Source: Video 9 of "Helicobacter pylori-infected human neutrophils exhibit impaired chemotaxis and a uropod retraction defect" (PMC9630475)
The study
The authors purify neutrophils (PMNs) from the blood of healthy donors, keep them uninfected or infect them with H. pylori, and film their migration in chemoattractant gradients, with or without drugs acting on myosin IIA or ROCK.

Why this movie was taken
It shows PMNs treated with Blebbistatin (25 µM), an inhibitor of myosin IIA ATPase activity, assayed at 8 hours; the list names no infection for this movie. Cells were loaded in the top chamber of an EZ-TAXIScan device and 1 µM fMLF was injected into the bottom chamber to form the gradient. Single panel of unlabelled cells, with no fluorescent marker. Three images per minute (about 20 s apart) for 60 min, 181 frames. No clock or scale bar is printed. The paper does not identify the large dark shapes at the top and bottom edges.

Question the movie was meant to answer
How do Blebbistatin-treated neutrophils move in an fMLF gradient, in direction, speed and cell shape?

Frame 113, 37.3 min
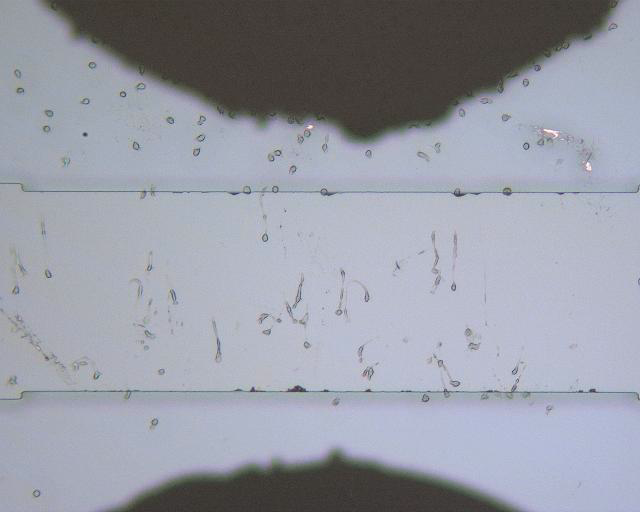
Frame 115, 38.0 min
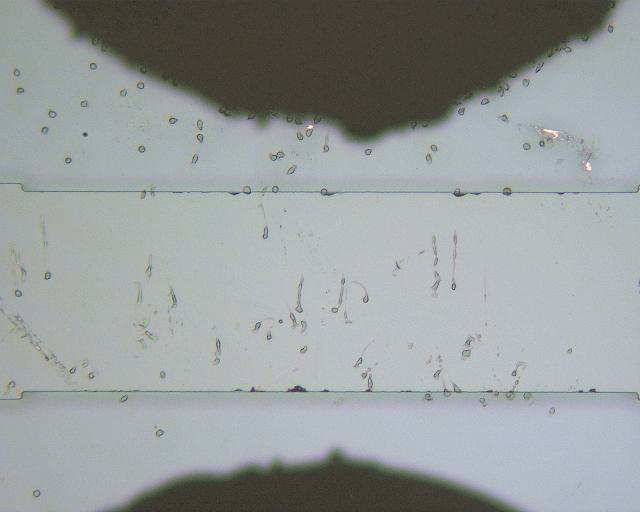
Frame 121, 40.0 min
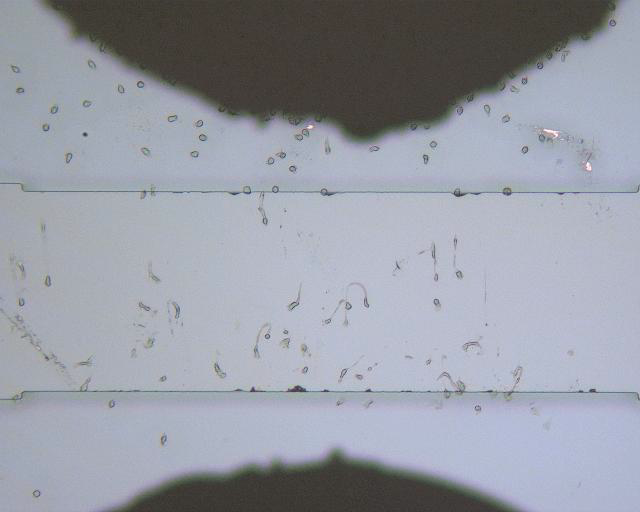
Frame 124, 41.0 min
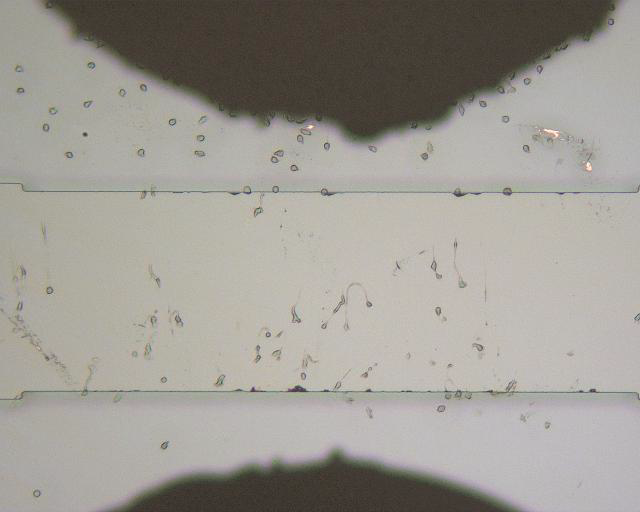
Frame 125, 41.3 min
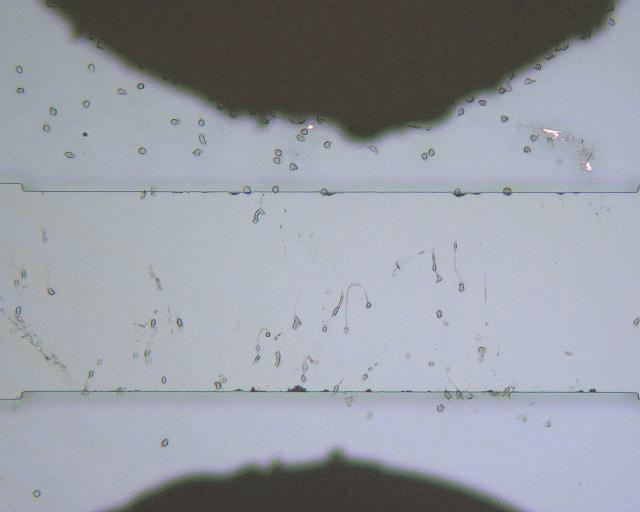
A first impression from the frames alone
A strand with little visible body persists about 10 min, then collapses into a small body that creeps forward. Frames: a thin straight strand with no cell-sized body attached is visible from about 37 min through 48.0 min. It shortens toward its downstream end within roughly a minute, leaves a small spread body by about 49.3 min, and that body lengthens along the gradient and creeps forward by 52.7 min. Inference: a remnant of a stretched cell may keep enough membrane and actin machinery to retract and re-form a front without a main body and with myosin IIA inhibited. The collapse comes after a long hold, which suggests a threshold release of adhesions. This is separate from the cell-splitting event because the source here is an almost bodiless strand.

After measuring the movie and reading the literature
A cell's broken tail became a crawling fragment
In one traced case, a hair-thin tail left behind by a drug-treated white blood cell stayed in place for over ten minutes, then gathered into a small pale blob that spread and moved on in the direction the cells were heading.

First, what could not be tested: this is one strand in one unlabelled movie. Whether the fragment lacks a nucleus, moves by actin, or works without myosin needs labels and drugs that are not here.

Neutrophils push out a front and pull in a rear. Blebbistatin blocks the motor of the rear, and the source paper reports long-tailed, elongated cells. The question is what happens to a tail that is left behind.

The thread the reader noticed is real. It goes back to a lead cell that walked down this column in the first 20 minutes, drawing out a thin thread. Part of the tail ran down and joined the body; the thread stayed. The cell then turned aside and reached the lower edge by about 33 minutes. A second cell crossed the same column, so parentage is likely rather than certain.

The thread sat without a visible body for over ten minutes. Its end was less abrupt than reported. Kymographs show a faint upstream knot setting off at about 43 minutes and arriving at about 49 minutes. A separate threshold measurement confirms the last 3.3 minutes of this, 38 pixels of steady shortening, but not the faint first half; an automatic knot tracer failed. No cell lies at the place where the thread gathers, which argues against a distant cell reeling it in. The result was a pale spread body with contrast of the same order as the strand's, which itself varied twofold, and about a third of a whole cell's. It rested for about two minutes, lengthened, and moved 37 pixels down the terrace in four minutes, then met another small body, after which I do not follow it.

Does it repeat? I did not find the whole sequence in the four other movies opened. Small bodies moving down-gradient gave 15 candidate tracks here, 29 in Video 5, 17 in Video 11, 6 in Video 10 (only 8 cell tracks) and 1 in untreated Video 3. Contact sheets show both true fragments and parts of stretched cells, so these are upper limits that suggest, without proving, an association with the inhibitors.

Motile pieces of human neutrophils are long known: cytokineplasts crawl off heated cells, and migrating cells tear away from stuck tails and reseal. What is left as new is that a rear remnant, after a long rest, appears to move on its own. The figure for this experiment plots only direction and speed. I score it as a new case of a known kind, seen once.

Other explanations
1. Strand attached to a distant cell that reels it in (0.07). For: a faint beaded continuation led toward the lead cell until about frame 98, and a thread below resolution cannot be excluded. Against: that cell has gone, no thread is visible later, and the upper end moves to y about 317 where no cell lies.
2. A separate small body moving down the strand or arriving unseen (0.10). For: the knot is a travelling spot, small bodies are common here, and one sits nearby at about (480,337). Against: the strand disappears as the knot arrives, and the neighbour stays separately visible.
3. Passive debris: elastic recoil, then drift (0.08). For: one object, low resolution; recoil alone could explain the shortening. Against: it rests, elongates and then moves while nearby specks stay put.
4. Parentage: strand from the second cell in the column, or mixed (0.15, independent of the above). It would still be a neutrophil tail.
5. Imaging artefact (<0.02): excluded by checks.

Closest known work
Nearest, PMC3694118 (opened, passages only): describes cytokineplasts, motile cytoplasts of human PMN that crawl off a heated cell and pinch free, and migrating cells that tear away from the adherent uropod, the membranes resealing; it cites stored cytoplasts with retained chemotactic function. Same: intact, motile human neutrophil pieces and torn tails. Different: there the crawling piece is the front; a torn tail is not said to crawl; no myosin inhibitor. What is left as new: a rear remnant resting as a thread, then gathering and moving, seen once.
PMC13419584 (opened, passages only; 2026 preprint): motile anuclear neutrophils in lung capillaries. Different: in vivo, whole-cell-sized, not from tails.
PMC12341899 (opened, passages only): enucleated amoebae migrate in gradients. Different organism and method.
PMC3808352 (opened, keyword search returned no match; abstract): uropod retraction defect without filamin-A; no fragment fate in the abstract.
PMC9630475 (source, opened): long tails, not their fate.
PMC4928115, PMC8230032 (abstracts only): tether breaking in rolling neutrophils; a different process.

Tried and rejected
Strand-tip threshold is unusable before frame 108 because passing cells contaminate the control box (up to 17.7). It shows no steady shortening before frame 136 (top stays at 271-278), so the early part of the knot's path rests on the kymograph only. The automatic knot tracer stayed at y about 290 until frame 138, against my reading; it had locked onto the strand's dark middle and I discarded it. The small-object tracker picks up the known event (frames 130-181, strand and fragment merged) but also takes pieces of stretched cells, so its counts do not measure fragment rates. After frame 167 fragment contrast jumps to about 10 on contact with another body, so later positions are not used. Sudden one-minute collapse: not supported as the whole event. Micrometre speeds not claimed: no printed scale.

